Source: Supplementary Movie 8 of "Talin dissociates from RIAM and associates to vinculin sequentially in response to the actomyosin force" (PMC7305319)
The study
The authors use a cell-free microscopy assay with purified proteins to test how force from actin and myosin II affects the binding of two partners, RIAM and vinculin, to different parts of the adhesion protein talin. Talin constructs are fixed on a glass surface in disks 5 µm in diameter, spaced 30 µm apart; actin and myosin in solution can self-assemble and pull on the talin through its actin-binding domain.

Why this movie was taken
It follows all the components together on one talin construct, R11, which has a RIAM-binding site and one vinculin-binding site. The mix holds 100 nM mCherry-RIAM 1-306, 100 nM EGFP-vinculin head (Vh), 2.4 µM actin (1% Alexa647-labelled) and 50 nM myosin II (unlabelled); AM means actomyosin. Four panels show the same field, left to right: RIAM, Vh, actin (all in the fire colour scale, dark blue low to white high), and a merge of RIAM (red) and Vh (green). One frame every 60 s, 0 to 2400 s. Scale bar 10 µm.

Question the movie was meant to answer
How does the signal of RIAM, Vh and actin in the disks behave over time, and how do the three compare in timing?

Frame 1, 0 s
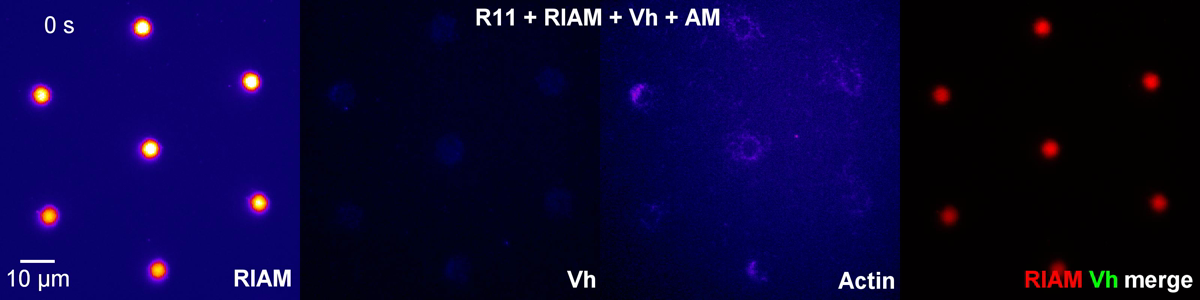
The system is a stripped-down talin adhesion site. Each disk carries immobilised talin R11, a helical bundle joined to talin's actin-binding domain. From other work, RIAM binds such bundles when they are folded, whereas the vinculin-binding helix lies buried in the bundle core and becomes available when the bundle is pulled open. Here actin filaments should attach to the actin-binding domain and myosin II should slide them, stretching R11 against its anchor on the glass. With both partners in solution, the experiment asks whether that force trades RIAM for Vh, and when.

At 0 s the talin looks mostly folded. RIAM is already concentrated on all seven disks, far above the surrounding solution, so it binds before much actin has collected. Vh is barely detectable there; the faint haze could be a few exposed sites, weak nonspecific binding or signal leaking from another channel. The merge accordingly shows only RIAM.

Actin has begun to assemble, but sparsely and unevenly: thin, ragged rings surround some disks, with denser patches at two of them. Filaments are probably being captured or organised first around the disk edges. One frame cannot show whether myosin is pulling yet, but the low Vh suggests that few talins have been opened.

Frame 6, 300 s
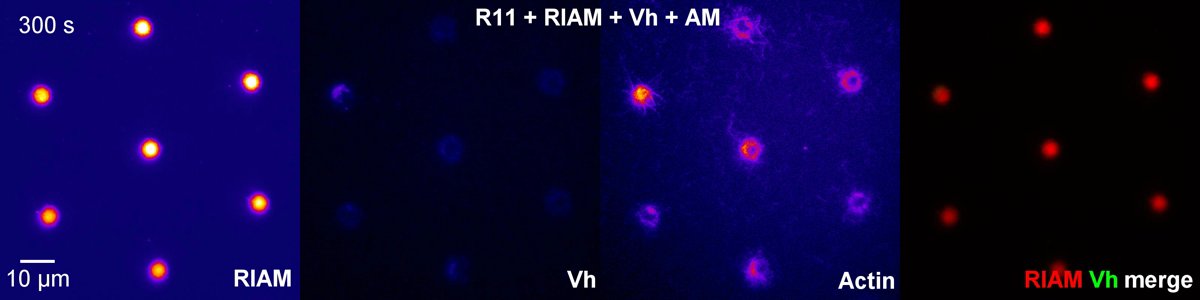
Actomyosin is now building up on the talin, and the first R11 bundles are probably being pulled open, with a first local loss of RIAM. Actin enriches on all seven disks but not in step: the left disk, which began with a dense patch on one side, fills in within two to three minutes, while the central ring thickens and closes inward mainly after 180 s. Filaments radiate from the busiest disks, as expected if filaments captured by the actin-binding domain are gathered and bundled by myosin, though myosin is unlabelled and polymerisation alone could add actin.

Vh is still weak, but it rises above the initial haze as a crescent on the left disk, on the side where actin first collected, more faintly on the bottom disk's actin-rich side, and as a faint ring on the central disk. This local match favours force-exposed vinculin sites over uniform background binding. RIAM has fallen about 11% on the left disk, more on its actin-rich side (about 16%) than opposite (about 6%), but only 2-5% on the other six, so most R11 is probably still folded. Actin leads; on the left disk RIAM is already dropping at 180 s, when Vh has barely risen.

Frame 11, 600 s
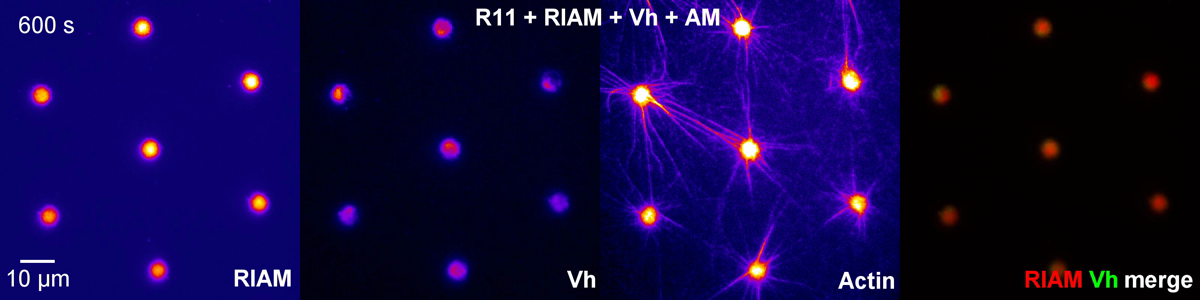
Actomyosin has become a linked, probably contractile network, and talin is now responding: Vh binds all seven disks and RIAM is leaving all of them. Actin first fills the disks and then sends out bundles. Those from the left-hand actin-rich disk and the central disk join by about 540 s, and several straight cables span them by 600 s. Straightness between two anchors suggests tension from myosin, though force is not measured here.

Vh rises mainly after 420 s on most disks, a few minutes behind actin, as expected if stretched R11 exposes its buried helix. The upper right disk has dense actin but little Vh, confined mostly to its lower side, and keeps the strongest RIAM, so actin amount alone does not set the response; pulling there may be later or less effective. The right disk has as little Vh, but its actin arrived about two minutes later.

RIAM is down by about a quarter on the left disk, 16-21% on five others and only 9% on the upper right one. The mixed merge probably reflects folded, RIAM-bound talins beside opened, Vh-bound ones, since one disk averages many molecules.

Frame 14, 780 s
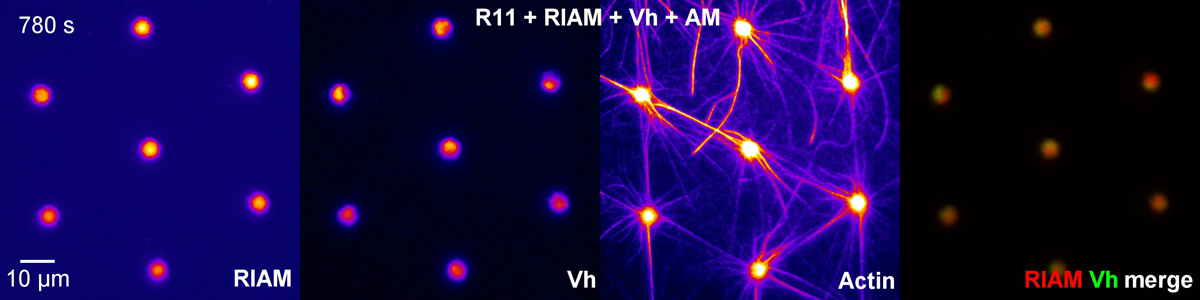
The actomyosin is pulling the disks into a shared network, and more R11 is probably being opened as a result. Strands between the left and central disks gather by 660 s into one thick, straight cable, and new links reach the right and bottom disks by 780 s. Some links are short-lived: a straight top-to-central cable at 660 s is gone by 720 s, and a central-to-bottom one is lost by 780 s. Curved bundles now lie among the taut ones, so cables probably break, detach or merge as tension redistributes.

Vh climbs steadily on every disk but stays off the cables, consistent with binding talin rather than actin. The upper right disk roughly doubles its Vh, still led by its lower side, so its response was delayed, not absent. RIAM loses another 6-10% of its starting signal on each disk in these three minutes, close to its fastest rate, and remains strongest on the upper right disk. On the left disk Vh is about twice as high on the side where actin first collected, and RIAM has fallen slightly further there, suggesting that talin opens region by region. Actin saturates the display in the disks, hiding any further rise.

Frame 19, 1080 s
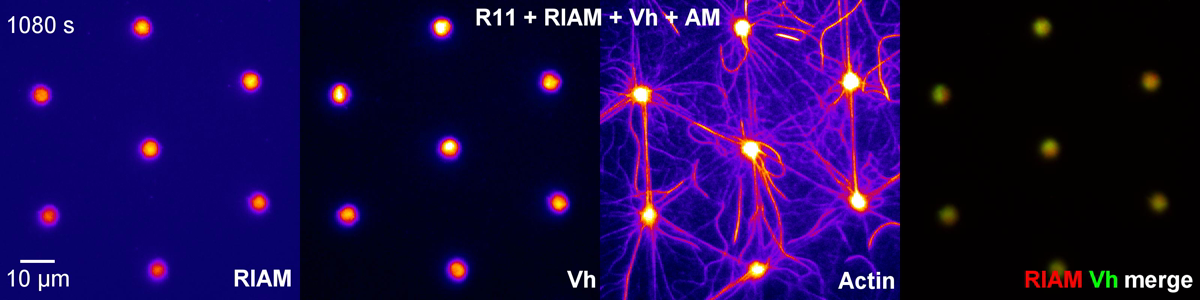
Talin R11 keeps shifting from RIAM-bound towards Vh-bound, even though the cables pulling on it are constantly replaced. Vh climbs on all seven disks; the top and central ones carry the most, and the upper right disk now gains Vh as fast as the top one. RIAM has fallen to about two thirds of its starting level on most disks, but only to about 73% on the upper right one, so that disk lags more in RIAM release than in Vh level. The merge moves from RIAM-dominated towards mixed or Vh-leaning, and the left disk keeps its uneven Vh.

Actomyosin, by contrast, remodels within single minutes. The central-to-right and right-to-bottom cables are taut at 900 s and gone by 960 s. The thick left-to-central cable thins after 960 s, while an upper-right-to-right cable forms by 900 s and persists. Around the central disk, bundles curl into loops at 1020 s, probably slack ends that buckled or recoiled after release.

Vh does not dip when cables are lost, so contraction within and around each disk may sustain the stretch. Bound Vh may also keep R11 open: in single-molecule stretching, vinculin head stops talin bundles refolding once force is released (PMC4941051).

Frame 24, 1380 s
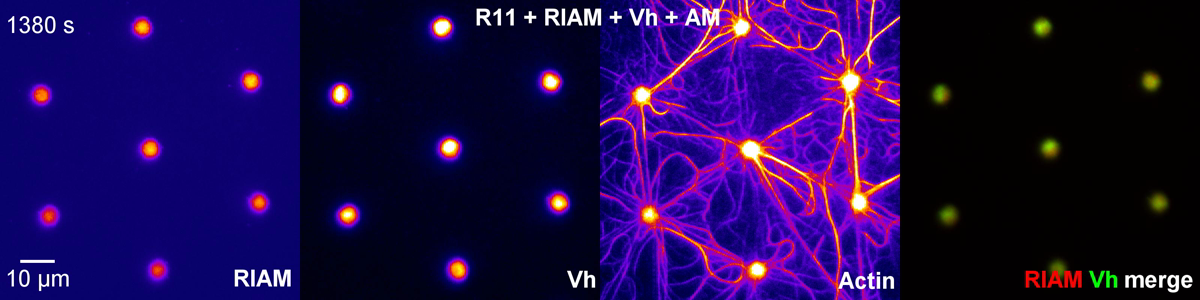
The network is in constant turnover, breaking and rejoining, yet it keeps converting R11 towards the Vh-bound state. At 1140 s the left-to-lower-left cable is thinning, and it is lost by 1200 s, while bundles fold into hairpins beside the lower left disk, probably by recoil or buckling after release. That disk's link to the bottom one, faint at 1140 s, is a thick cable again by 1200 s. The left-to-central cable tightens again, then is largely lost by 1260 s as the left disk links to the top one. Thick curled bundles crowd between the top, central and upper right disks at 1320 s and have mostly cleared by 1380 s. The upper-right-to-right cable thins at 1140 s without breaking and thickens again by 1260 s, so not every link is short-lived.

Vh integrates over this turnover: it rises smoothly on every disk, even the lower left one, whose actin core dims by 1380 s. This fits sustained local pulling, slow Vh release, or both. RIAM fades more slowly now, by only 2-4% of its starting level, and remains clearly bound everywhere, so exchange is incomplete, with the upper right disk still most RIAM-rich.

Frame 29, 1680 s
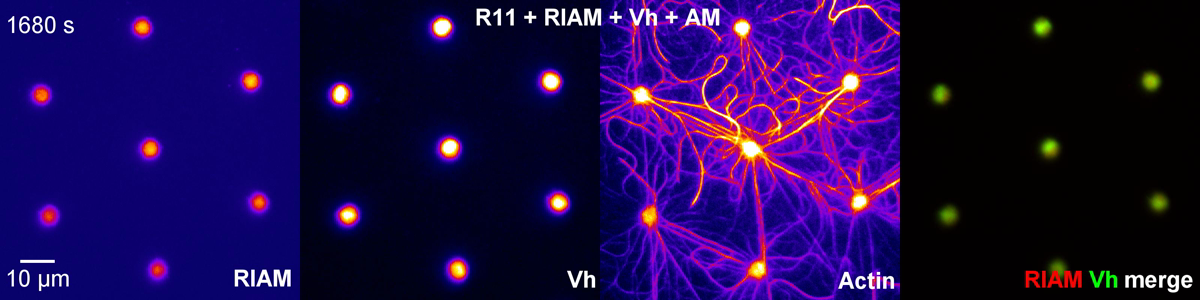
The talin on the lagging upper right disk is now catching up: its merge shifts from mixed to Vh-leaning as Vh rises and RIAM thins, so it appears to follow the same exchange with a delay. Elsewhere Vh still rises and RIAM fades slightly, though both stay bound on every disk. Vh is near the top of its display range at the centre of several disks, but their unsaturated rims brighten by 12-16% over these five minutes, and the upper right rim by about a quarter, so Vh has not reached a plateau.

Actomyosin keeps breaking and reconnecting. The left-to-central cable re-forms by 1500 s, frays into a hooked end near the central disk at 1560 s, is gone at 1620 s and is rebuilt as several strands by 1680 s. A kinked central-to-bottom bundle at 1560 s gives way to a straight one by 1620 s, probably as myosin takes up slack or a new bundle replaces it.

The lower left disk gains more Vh despite a dimmer actin core and mostly thin filaments. Modest local pulling may suffice to open further talins, while bound Vh may keep opened ones from refolding; this movie cannot separate them.

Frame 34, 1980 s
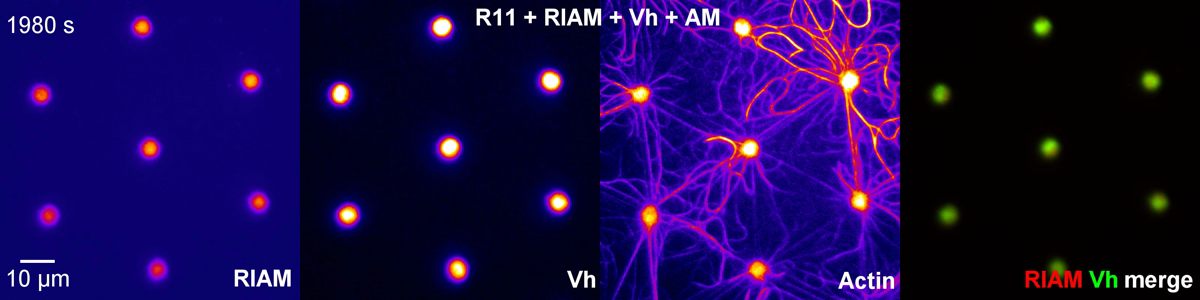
R11 keeps converting slowly to its Vh-bound state while the long-range network pulling on it thins and partly collapses. The central disk, until now a main hub, shows this best. Its links to the bottom disk fan into several strands at 1740 s, then dwindle to faint threads by 1860 s. It is cabled again to the left, top and upper right disks at 1920 s, yet by 1980 s these thick cables are gone, leaving a hooked bundle and slack loops at its edge, probably recoil after release. Bundles now loop around the upper right disk, which keeps a taut cable to the right disk, present since 1860 s.

Vh does not fall on the central disk, or on the bottom disk as its actin core dims: the unsaturated rims of all seven disks gain 7-14% in Vh, so display saturation is not masking a loss. Either short-range pulling persists or bound Vh keeps R11 open. RIAM thins by only 3-4% of its starting level, and the merge leans further towards Vh, so RIAM release may be nearing a plateau with over half of the starting signal retained.

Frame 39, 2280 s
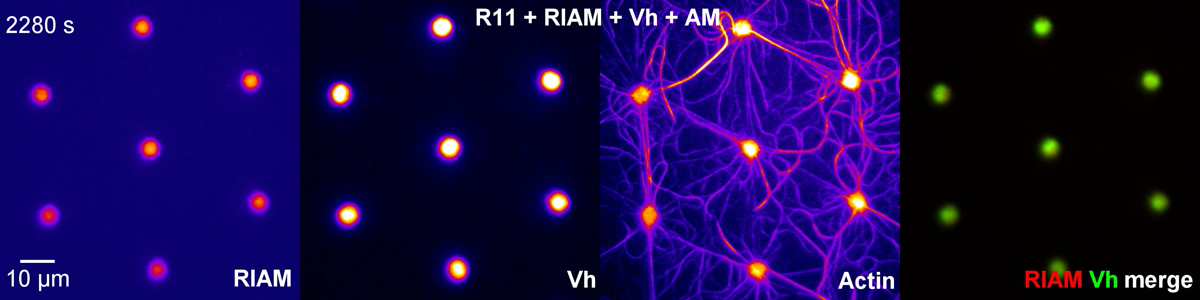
R11 is approaching a steady state: RIAM is almost flat, losing about 2% of its starting level, and Vh rises only slowly, by 6-10% at the unsaturated disk rims, although the actomyosin around them keeps breaking and rebuilding. By 2100 s the central disk is cabled to the left one and joined to the bottom one by parallel strands, while a straight cable links the lower left and bottom disks. The last two connections are gone by 2160 s, leaving curved bundles that were probably released or buckled. By 2280 s a left-to-lower-left cable has formed again, and a thick, bent bundle runs from the top disk toward the left one. This recovery does not last: actin between the disks drops by about a quarter between 2100 and 2280 s, through network thinning, bleaching of the label, or both.

The lower left actin core dims further and the left core is dimmer at 2280 s, yet neither disk loses Vh even at its unsaturated rim. Retained Vh could reflect continuing local tension, slow release, or stabilised open R11. Residual RIAM probably marks bundles that remain folded.

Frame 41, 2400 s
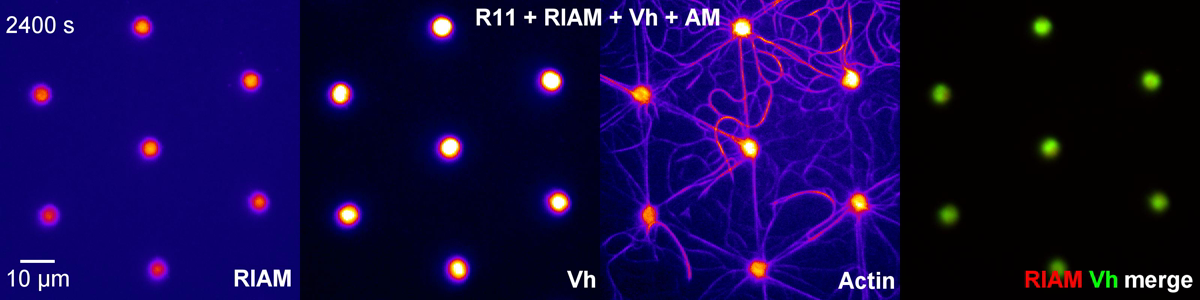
R11 ends the movie in a near-steady mixed state: RIAM and Vh show no clear change on any disk, while actomyosin rewires within single minutes. The top-to-upper-right cable is reduced to faint strands by 2340 s as a thick upper-right-to-right cable forms, which is itself lost by 2400 s. Filaments clear between the central, lower left and bottom disks, then thin straight links from the central disk to both appear by 2400 s. Long loops below the top disk are probably released, slack bundles. Actin cores dim by roughly a tenth on the right, upper right, bottom and lower left disks, and actin between disks fades too, without Vh loss even at the unsaturated rims.

Overall, actin builds up first, RIAM starts to fall as actin fills the disks, and Vh rises behind it: at 600 s RIAM has made almost half of its total loss but Vh only about a quarter of its total gain. RIAM loss is partial, ending at 54-59% of the start. Bleaching explains little of it, since RIAM on R11 without actomyosin stays within about 2% over 1200 s in a companion movie at the same frame interval. With actomyosin but no Vh, a companion movie shows RIAM falling by about half, so Vh is not needed to displace it. Force-driven opening of R11 fits, although removing actin and myosin together does not isolate force.

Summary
Talin R11, anchored on glass, works here as a force-sensitive switch. Folded bundles should bind RIAM, while stretching by actomyosin should expose the buried helix that binds Vh.

At 0 s all seven disks carry strong RIAM, barely detectable Vh and only ragged actin rings or patches. By 300 s actin has enriched on the disks; Vh first appears where actin collected early, and RIAM has already dropped about 11% on the disk with most actin. By 600 s the actin cores are dense and straight cables link disks, so the network is probably contractile; Vh is on every disk and RIAM is down 9-24%. Up to about 1680 s Vh climbs and RIAM fades, with the upper right disk lagging and then catching up. Meanwhile cables form, break and curl within minutes, probably as tension is released.

After about 1980 s RIAM is nearly flat and Vh creeps up slowly. By 2400 s most actin cores and the network between them are dimmer, yet Vh stays high and RIAM remains at 54-59% of its start, so the disks end in a mixed, Vh-dominated state.

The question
Actin rises first, mostly within 300-600 s, then saturates the display, and most disk cores dim late. RIAM starts high and falls as actin fills the disks, mostly between 300 and 1080 s: on the three disks whose RIAM and Vh stay largely within range for longest, half of its loss is reached at 630-700 s. Vh follows, rising mainly after 420 s and reaching half of its gain there at about 850-920 s, then still climbing slowly to the end. Thus actin leads, RIAM release comes next and Vh binding trails it by roughly three to five minutes, although the two overlap.

The movie answers the order clearly, but absolute rates less well, because actin, early RIAM and late Vh saturate in places. Companion movies help with cause: without actomyosin RIAM on R11 stays within about 2% over 1200 s and Vh stays faint, and with actomyosin but no Vh RIAM still falls by about half. So bleaching or competition from Vh is not the main cause of RIAM loss. Actin without active myosin would be needed to isolate force.

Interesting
Vh outlasts actin. Between 1380 and 2400 s several actin cores dim and cables vanish, yet Vh keeps rising even at unsaturated disk rims. Bound vinculin head is known to stop stretched talin bundles refolding (PMC4941051); weak local pulling may also suffice, and bleaching of the actin label may exaggerate its loss. I am confident in the retained Vh, but not in the mechanism. Stopping myosin or severing actin late, with Vh photobleaching recovery, would test it.

RIAM leaves before Vh fully arrives. At 600 s RIAM has made almost half of its total loss but Vh only about a quarter of its gain. A modest stretch may spoil the RIAM site before the buried helix is free, or Vh may bind slowly to opened R11. I am fairly confident in the order, not the reason. Varying Vh concentration would separate slow binding from a second unfolding step.

Dense actin is not enough. At 600 s the upper right disk has a bright actin core but little Vh and has lost only 9% of its RIAM. Its filaments may carry less myosin or be poorly arranged for pulling. The delay is clear, but in one disk; its cause is a guess. Labelled myosin and traction sensors across many disks could test it.

